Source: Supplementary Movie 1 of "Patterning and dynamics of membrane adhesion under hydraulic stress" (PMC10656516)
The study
The authors use a cell-free model of cell-cell adhesion. Giant lipid vesicles (GUVs) are stuck to a glass-supported lipid bilayer (SLB), or to each other, by mobile biotin-NeutrAvidin bonds. They apply osmotic shocks, film the contact zone and compare it with a physical model.

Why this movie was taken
It is the basic description of how a GUV-SLB contact responds to a shock. Both membranes are DOPC with 0.2 mol% biotinylated lipid. Red is the lipid membrane (rhodamine-labelled lipid, in both vesicle and SLB); green is NeutrAvidin-DyLight 488, the bond protein. The two channels are overlaid in one panel, viewed at the adhesion zone (inverted fluorescence microscope, 60x oil objective). The shock is hyper-osmotic, 100 mM: more concentrated glucose solution is added outside the sucrose-filled vesicle. The printed clock runs from 1 to 122 s over 122 frames, about 1 s apart; how its zero relates to the moment of the shock is not stated. Scale bar 20 µm.

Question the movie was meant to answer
How do the adhesion zone, the membrane and the bond protein change, if at all, after a hyper-osmotic shock, where and when?

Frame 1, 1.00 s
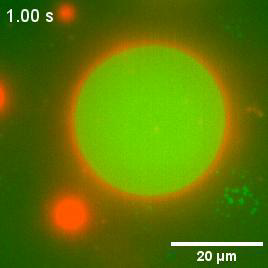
The giant vesicle is held to the supported bilayer by NeutrAvidin bridging biotinylated lipids on both membranes. In fluid DOPC these linkers can diffuse, so they collect where the membranes come close enough to be bridged. Bonds gather and spread the contact until the adhesion gain is balanced by membrane tension and the crowding of the bonds. The enclosed sucrose fixes the volume on short timescales, because water crosses the bilayer far more easily than sugar. The 100 mM shock should draw water out, leaving excess membrane area and a pressure imbalance; the test is whether the bonded zone spreads, peels or becomes patterned.

At present the contact looks like a mature, fully bound adhesion. NeutrAvidin fills a nearly circular disc about 33 µm wide, far above the surrounding bilayer, with a sharp, smooth border. It is level across the inner half and only modestly dimmer toward the edge. No unbound pockets are resolved, so the membrane is probably flat and taut. The lipid-rich halo just outside is probably the free vesicle wall curving up out of focus. Smaller lipid-bright neighbours show no obvious NeutrAvidin disc, so they may be unbound or weakly bound; the NeutrAvidin puncta nearby are probably aggregates. Nothing yet shows an osmotic response, although the clock cannot tell us whether the shock has arrived.

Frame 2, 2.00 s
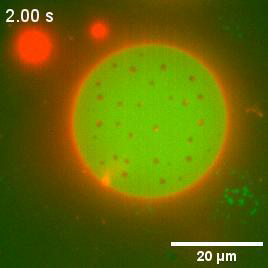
The bonded contact is breaking open locally: about 30 small pockets, mostly around 1 µm wide, have appeared across the disc within one frame interval. NeutrAvidin drops in each while lipid signal remains, so the membranes have probably separated there without tearing. The likely cause is that the shock draws water out of the vesicle into the narrow cleft faster than it can drain sideways. Pressure then pries the membranes apart, and mobile bonds are pushed into the still-adhered zone. The pockets are scattered through the interior, with fainter ones near the rim, where drainage is easier. A few coincide with faint specks already present, suggesting that small defects helped some to open.

The outer contact has not peeled; it is about 1 µm wider, probably because lost volume frees membrane area. A lipid-rich tuft at the rim may be some of that excess. The neighbouring vesicles have shifted, supporting weak or no binding and suggesting flow from the added solution.

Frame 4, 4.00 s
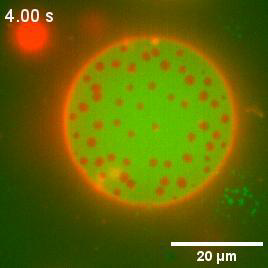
The contact is doing two things at once: it spreads outward while blistering inside. The NeutrAvidin disc has widened from about 34 to 37 µm in 2 s, consistent with water loss freeing membrane to bind new bilayer. Meanwhile the pockets have increased to roughly 50, and many have grown to about 2 µm, so trapped water is probably still prying the membranes apart. Lipid persists in each pocket, supporting separation rather than tearing.

Growth is uneven. Central pockets widen a little but stay few and small, while the outer zone, including the newly adhered margin, gains most new pockets and the largest ones. This corrects my earlier suggestion that easier drainage protects the rim. NeutrAvidin is dimmer there, so bonds are probably sparser and the membrane easier to detach, even if cleft pressure peaks centrally. Most older pockets stay nearly in place, but one neighbouring pair has drawn together and now touches, perhaps beginning to merge. The lipid tuft now lies partly inside the advancing edge, suggesting that excess membrane has been overrun.

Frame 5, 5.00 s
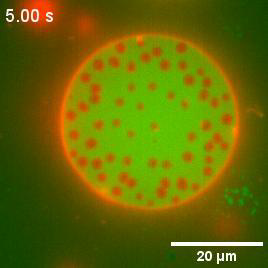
The contact is still spreading at an almost unchanged pace: the NeutrAvidin disc gains about 1.3 µm in this second, to roughly 38 µm, much like the 1.4 µm per second just before. Probably water loss is still freeing membrane as fast as it did at first. NeutrAvidin remains dimmer in the new margin than at the centre, so bonds are probably not arriving fast enough to fill it to central density.

The pockets respond unevenly. Small marginal ones swell to about 2 µm, a few new ones open near the advancing edge, and the total approaches 60, while the central pockets deepen and widen only slightly. This strengthens the idea that sparsely bonded membrane yields most easily. Several marginal pockets also shift outward with the edge, perhaps carried by the spreading membrane.

Touching pockets have not fused; the earlier pair has separated slightly, so a bonded bridge probably still divides them. The lipid tuft is gone from the interior and a bright patch sits at the nearby rim, so my suggestion that it was overrun and trapped now looks doubtful.

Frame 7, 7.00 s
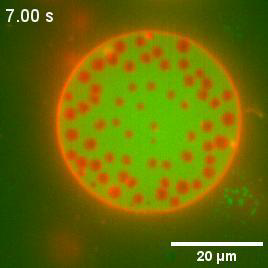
The contact keeps spreading, but now at about half its earlier pace: the NeutrAvidin disc gains roughly 0.7 µm per second, to nearly 40 µm. Water loss is probably still freeing membrane, but the easily recruited area or the supply of linkers may be running down. NeutrAvidin stays dimmer in the outer zone, consistent with expansion outpacing the supply of linkers.

Blistering is turning from opening new pockets toward enlarging and joining existing ones. Near one edge, two pockets touch and within about a second become a single one nearly 3 µm wide, the first clear fusion. The bonded bridge between them probably peeled or its linkers diffused aside; one larger pocket also needs less bonded boundary. Contact alone is not enough, because other touching pairs remain divided.

A barely visible marginal spot has swollen to over 1 µm, while another small pocket has almost faded, perhaps losing water to its surroundings. Central pockets grow only slightly. Lipid-rich patches at the rim change position within a second, suggesting mobile membrane folds or tubes.

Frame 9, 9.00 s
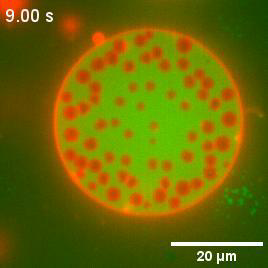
The contact is probably shifting from opening pockets to swelling those it has. NeutrAvidin spreads about 1 µm further in two seconds, to roughly 40.5 µm, so the advance continues to slow, perhaps because freed membrane or linkers are running short.

Outer pockets keep enlarging, and the fused one is now rounder and about 3 µm wide, as tension along its bonded edge would favour. A few new or barely visible spots become pockets, all near the margin. Touching pairs stay separate, so fusion remains rare, and the central pockets hardly change. Several large pockets look dimmer in lipid at their middles than at their edges, which could mean the vesicle membrane is doming upward out of focus.

A lipid-rich sphere nearly 3 µm wide sweeps along the rim and comes into focus there without a NeutrAvidin disc. It is probably a drifting neighbour vesicle, though a bud cannot be excluded. A lipid tuft inside the margin moves from one pocket to the next, so some excess membrane remains mobile inside the contact's outline.

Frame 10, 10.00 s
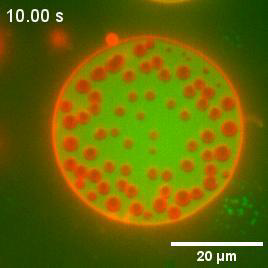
The contact now loses a large pocket as well as building others. One roughly 3 µm pocket at the margin vanishes within this second, and NeutrAvidin returns where it stood, leaving only tiny dark spots. Its water probably escaped through a brief opening to the rim, letting the membranes touch and mobile linkers rebind, with the specks as trapped remnants. The whole field, pockets and substrate puncta alike, jumps by about 2 µm in the same second, so a mechanical jolt may have triggered the collapse. Such fast closure fits separation without permanent damage. Several other small pockets appear along the same stretch of margin, perhaps from water trapped as the edge advances.

Elsewhere along the margin, two neighbouring large pockets join into one elongated pocket about 4 µm long, not yet rounded, so its bonded bridge has just given way. Most other touching pairs stay divided and the central pockets hardly change.

The disc widens by no more than about 0.5 µm, so spreading continues slowly. The lipid-rich sphere travels about 3–4 µm along the rim while remaining against it, so it is probably mobile and perhaps tethered.

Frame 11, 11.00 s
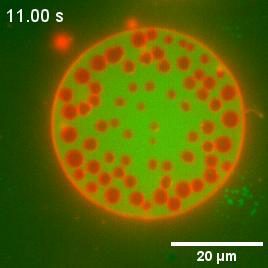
The contact is coarsening and refilling at once. Near one edge, two touching marginal pockets merge into a single round one about 3.5 µm wide, so the bonded bridge gave way and the outline relaxed within a second. The elongated pocket from the last note is already plumper, as line tension along its bonded edge would favour. Contact still does not ensure fusion: another touching pair has moved apart, with NeutrAvidin now between its members.

The tiny dark spots along the margin, including where the large pocket vanished, have all swollen to roughly 1–2 µm. Resealing there therefore brought only brief relief; probably water is still entering the cleft and the sparsely bonded membrane reopens at the remnants. The central pockets do not grow.

The disc keeps spreading slowly, at roughly half a micrometre per second since 9 s. The lipid-rich sphere moves another 4–5 µm along the rim. On the opposite side the advancing edge has reached a thin lipid thread that has lain fixed on the supported bilayer since the first frame, so that thread is old debris or a tube on the substrate rather than newly freed vesicle membrane.

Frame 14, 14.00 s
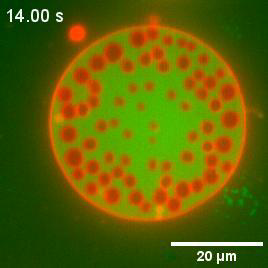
The contact is settling: spreading has nearly stalled and the blister pattern is holding. NeutrAvidin widens by under 1 µm in these 3 s, to about 42.5 µm, and the outermost margin gains no clear new pockets. Probably water loss now frees membrane more slowly, and pressure in the cleft is nearing balance with the bonds and membrane tension.

The elongated pocket stays lopsided and briefly shows two lobes, then becomes round by the end, about 4 s after it joined. The earlier merger rounded within a second, so relaxation speed varies, perhaps because linkers and water must rearrange locally. Other touching pockets stay divided. A few small marginal pockets swell slightly; central ones do not.

Patches rich in both lipid and NeutrAvidin move or appear between marginal pockets, including one that extends inward from the rim. They are probably mobile membrane folds or tubes carrying linkers, so some excess area remains loose.

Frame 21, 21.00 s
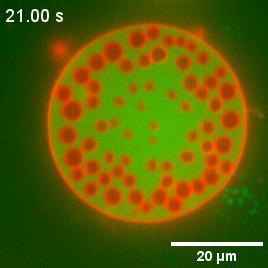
The contact has moved from nucleating blisters to coarsening them by fusion. Spreading has almost stopped, with the NeutrAvidin disc gaining only about 0.7 µm in 7 s, to roughly 43 µm, so water loss is probably freeing little more membrane. Meanwhile three pairs of outer pockets merge. The first passes through an elongated shape and rounds within about a second; the other two join a few seconds later. The largest product is about 4 µm wide and covers roughly the combined area of its parents. Once a bonded bridge fails, line tension along the adhesion edge probably rounds the pocket.

Small pockets beside large ones neither visibly shrink nor feed them, and central ones hold their size, so the bonded membrane probably passes little water between pockets over these seconds. Contact still does not ensure fusion: several touching pairs persist.

The lipid- and NeutrAvidin-rich patches fade from the margin, so this loose membrane was probably mobile or reabsorbed. One tiny pocket opens near the rim. Two lipid-rich spheres are present outside: the one at the rim slides about 10 µm further round it, mostly blurred, while a second, a little way off, dims and partly recovers, probably bobbing through focus.

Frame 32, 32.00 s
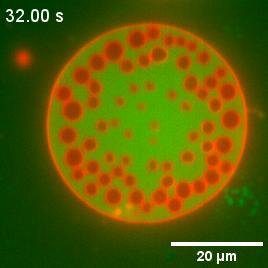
The large-scale pattern has almost stopped changing, but the innermost pockets are quietly refilling. Over 11 s the NeutrAvidin disc widens by only about 0.2 µm, no pocket clearly fuses, and the large outer ones keep their size; touching pairs persist. In the smallest pockets near the centre the NeutrAvidin deficit shrinks by about a tenth. Water loss has probably slowed as the vesicle nears osmotic balance. The tightest-curved pockets would then be squeezed hardest by membrane tension and could leak first: in models of connected micro-lumens, pressure sends water from small lumens to large ones (PMC8445475). No large neighbour visibly gains here.

NeutrAvidin is still dimmer at the margin than at the centre, so linkers have not evened out. Diffusion over roughly 20 µm, with pockets in the way, probably takes longer than this.

The two lipid-rich spheres behave differently. The one at the rim creeps a few micrometres further along it and blurs away, so a tether or weak attachment remains possible. The other drifts several micrometres off, passing in and out of focus, as a free vesicle would. Patches rich in lipid and NeutrAvidin come and go at one margin, ending as two bright spots between pockets, so some loose membrane is still mobile.

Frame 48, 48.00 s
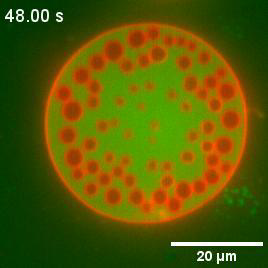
The contact keeps its outline and its large pockets, while its smallest central pockets go on refilling with NeutrAvidin. Over 16 s the disc widens by only about 0.2 µm, staying near 43.5 µm, and no pockets fuse or open. Large pockets keep their size and place, and touching pairs remain divided, so water input has probably almost ceased while bonded membrane still seals most of the cleft.

The innermost pockets lose a further eighth or so of their NeutrAvidin deficit, and the small marginal ones lose much less. The membranes there are probably settling back together as water leaks away, since tension along the bonded edge squeezes small pockets hardest. Fixed puncta on the bilayer stay as sharp as before, so this is not merely defocus. Large neighbours do not visibly gain.

Loose membrane is still mobile: a patch rich in lipid and NeutrAvidin fades, reappears at the rim, and ends up about 9 µm along the same margin, probably as a fold or tube sliding beneath the edge. The free lipid-rich sphere drifts out of focus, consistent with it being unbound.

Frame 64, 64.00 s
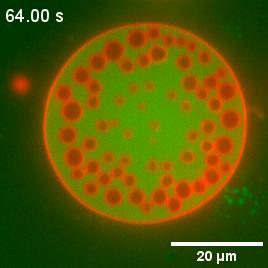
The contact is static at large scale but still healing at its centre. Over 16 s no pocket clearly opens, fuses or closes, and the NeutrAvidin disc widens by at most about 0.1 µm, staying near 43.7 µm. Touching pairs remain divided and the large outer pockets keep their size, so little water now seems to move into or out of those. Their pattern is probably held by trapped water and tight bonding around each pocket, rather than by continued inflow.

The innermost pockets lose roughly another sixth of their NeutrAvidin deficit. This steady loss supports slow leakage and rebinding in the smallest pockets. NeutrAvidin is still dimmer toward the margin, so linkers have not evened out.

The patch rich in lipid and NeutrAvidin at the rim fades away, probably because that loose membrane moved off or was reabsorbed. A lipid-rich sphere, possibly the earlier one, comes into focus outside the contact and then blurs without gaining a NeutrAvidin disc, as an unbound vesicle would.

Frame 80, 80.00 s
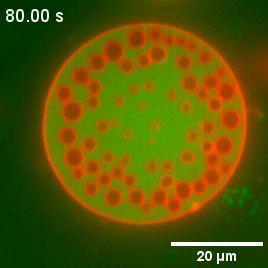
The contact keeps its outline and large pockets, and the slow refilling at its centre continues. Over 16 s no pocket clearly opens, fuses or closes, and the NeutrAvidin disc stays near 43.7 µm. Even touching marginal pockets remain divided. The smallest central pockets lose about another sixth of their NeutrAvidin deficit while the large ones hold their width. Water is therefore probably escaping from the smallest pockets over tens of seconds, and from the large ones much more slowly if at all, because the tightly bonded membrane around each limits drainage. NeutrAvidin also remains dimmer toward the margin.

Loose membrane visibly moves too. A faint patch containing both lipid and NeutrAvidin appears briefly inside one margin and is gone within about 2 s, then a brighter lipid-rich one forms at the far rim. These are probably separate small folds or tubes, so a little excess area still rearranges at the edge without disturbing the pockets. The lipid-rich sphere outside sharpens, then drifts out of view, still without a NeutrAvidin disc, as an unbound vesicle would.

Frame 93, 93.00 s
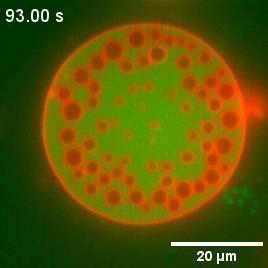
The contact barely changes at large scale: over 13 s no pocket clearly opens, fuses or closes, and the NeutrAvidin disc stays near 43.7 µm wide. Touching marginal pockets still keep their bonded bridges, so trapped water and tight surrounding bonds probably still hold the large pockets. The small central ones persist as lipid-rich spots, but their NeutrAvidin deficit falls by roughly another tenth, so slow rebinding beneath them probably continues.

Loose membrane still rearranges at the edge. The lipid-rich patch at the rim shifts slightly along it over the first few seconds and then disappears, as a mobile fold or tube might. A small patch containing lipid and NeutrAvidin appears at the opposite rim by the end.

Outside the contact, a blurred lipid-rich body comes up against the rim in the last 2 s, next to a thin curled lipid thread that was already there. It is probably a drifting vesicle, since diffuse lipid signal was nearby beforehand and no NeutrAvidin disc forms, though membrane expelled from the adhered vesicle cannot be excluded. The neighbouring pockets and bonded edge do not respond.

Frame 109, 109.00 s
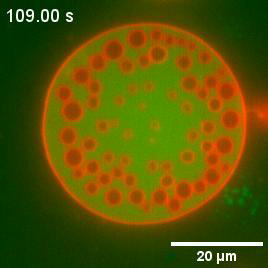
The contact holds its large pockets while the smallest central ones go on refilling. Over 16 s no pocket clearly opens or fuses, and the NeutrAvidin disc stays near 44 µm wide. Touching marginal pockets keep their bonded bridges, so their trapped water is not escaping measurably. The innermost pockets lose about a fifth of their remaining NeutrAvidin deficit; the faintest now hardly differs in NeutrAvidin from the bonded zone around it, so linkers have probably almost closed it. NeutrAvidin remains dimmer toward the margin.

The lipid-rich body at the rim resolves within about 3 s into a sphere roughly 6 µm wide, stays against the contact for several seconds, then moves a few micrometres away and blurs. It gains no NeutrAvidin disc, and neither the bonded edge nor the pockets beside it respond. This favours a free vesicle drifting past over membrane expelled from the adhered one.

Loose membrane still rearranges at the margin. The small patch seen last time is gone, and others carrying lipid and some NeutrAvidin appear briefly at separate places and fade within seconds, probably as mobile folds or tubes. They leave the pockets undisturbed.

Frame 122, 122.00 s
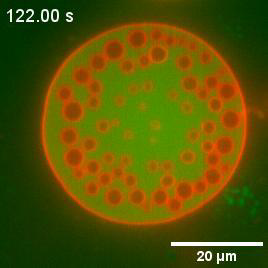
The contact ends the movie with its large pockets held and its smallest nearly refilled. Over these 13 s no pocket clearly opens or fuses, and the NeutrAvidin disc stays near 44 µm wide. Touching marginal pockets remain divided. The innermost pockets lose a little more of their NeutrAvidin deficit, down to about a seventh of that in a large pocket, although lipid still marks each one. The large pockets show much less NeutrAvidin and a lipid-rich ring, probably where the vesicle membrane bends steeply up from the bonded zone to dome over trapped water.

The drifting lipid-rich body leaves the rim within about 2 s, uncovering the thin lipid thread seen there before; neither the bonded edge nor nearby pockets respond, as expected for a free vesicle.

Overall, the contact spread and blistered within seconds and coarsened by fusion until about 20 s. It then kept its large pockets for at least 100 s while the small central ones slowly refilled with NeutrAvidin. Large pockets lie toward the NeutrAvidin-poor margin and small ones at the NeutrAvidin-rich centre, suggesting that bond density and trapped water together set the pattern. Full resealing, if it occurs, takes longer than this recording.

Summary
NeutrAvidin bridges biotinylated lipids on the giant vesicle and the supported bilayer, and its linkers can move within both fluid membranes. At 1 s they fill an unbroken disc about 33 µm wide. The hyper-osmotic shock probably draws water out of the vesicle, which frees membrane to bind more bilayer and also forces water into the narrow cleft.

By 2 s about 30 small pockets depleted of NeutrAvidin have opened, with lipid still present in each. By 5 s there are nearly 60, mainly toward the margin. The disc spreads at about 1.4 µm per second until 5 s, reaches nearly 40 µm by 7 s, and slows to 42.5 µm by 14 s. Outer pockets swell and some pairs fuse between 7 and 21 s, the largest reaching about 4 µm, while central ones stay small.

After about 21 s spreading nearly stops at 43–44 µm and the large pockets persist to 122 s, probably because tight bonding around them seals in the water. The smallest central pockets meanwhile refill slowly with NeutrAvidin.

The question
All three change. The adhesion zone widens by about 30% and gains about 70% in area; NeutrAvidin leaves discrete pockets, stays between them, and slowly returns to the smallest central ones; and the lipid membrane remains present over the pockets, outlining the large ones. Compare 1 s (unbroken), 2 s (first pockets), 7–21 s (spreading and fusion) and 32–122 s (large pockets held, central ones fading). Larger pockets lie toward the margin and smaller ones in the centre.

The movie answers where and when clearly on its own clock, but not the delay from the shock. It answers why only partly: water flow, pressure and membrane height are inferred, and there is no unshocked control.

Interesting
1. The pattern is not fully arrested. In the three innermost pockets the NeutrAvidin deficit falls steadily, from about half that of a large pocket at 9–14 s to about a seventh at 122 s, while large pockets keep their width. Fixed puncta and the contact rim stay equally sharp, so focus drift does not explain it. Slow drainage and rebinding is the simplest reading; in the paper's simulation and its DNA-linker movie, small pockets also tend to vanish first, over minutes. However, the lipid spots fade less and keep their width, so some pockets could instead be narrowing their necks into buds while bonds refill beneath. High confidence in the refilling, low in its route. Confocal z-stacks and a soluble dye added outside would test it.

2. NeutrAvidin dims as the contact spreads and stays dimmer toward the margin, where pockets grow largest. Its summed signal over the disc changes by only about 10% between 2 and 21 s while the disc area grows by about 60%, as expected if a nearly fixed pool of linkers is diluted, leaving weakly bonded membrane that opens easily. Moderate confidence, because bleaching and lipid overlap also matter. Calibrated intensity, photobleaching recovery and varied biotin density would test this.

3. A marginal pocket about 3 µm wide vanished between 9 and 10 s, leaving specks that swelled by 11 s. Closure is clear; drainage to the rim and reopening at trapped remnants are guesses. The field jumped by about 2 µm in that same second, so a mechanical jolt may have triggered it. Faster imaging with cleft dye and interference measurements of membrane height would help.

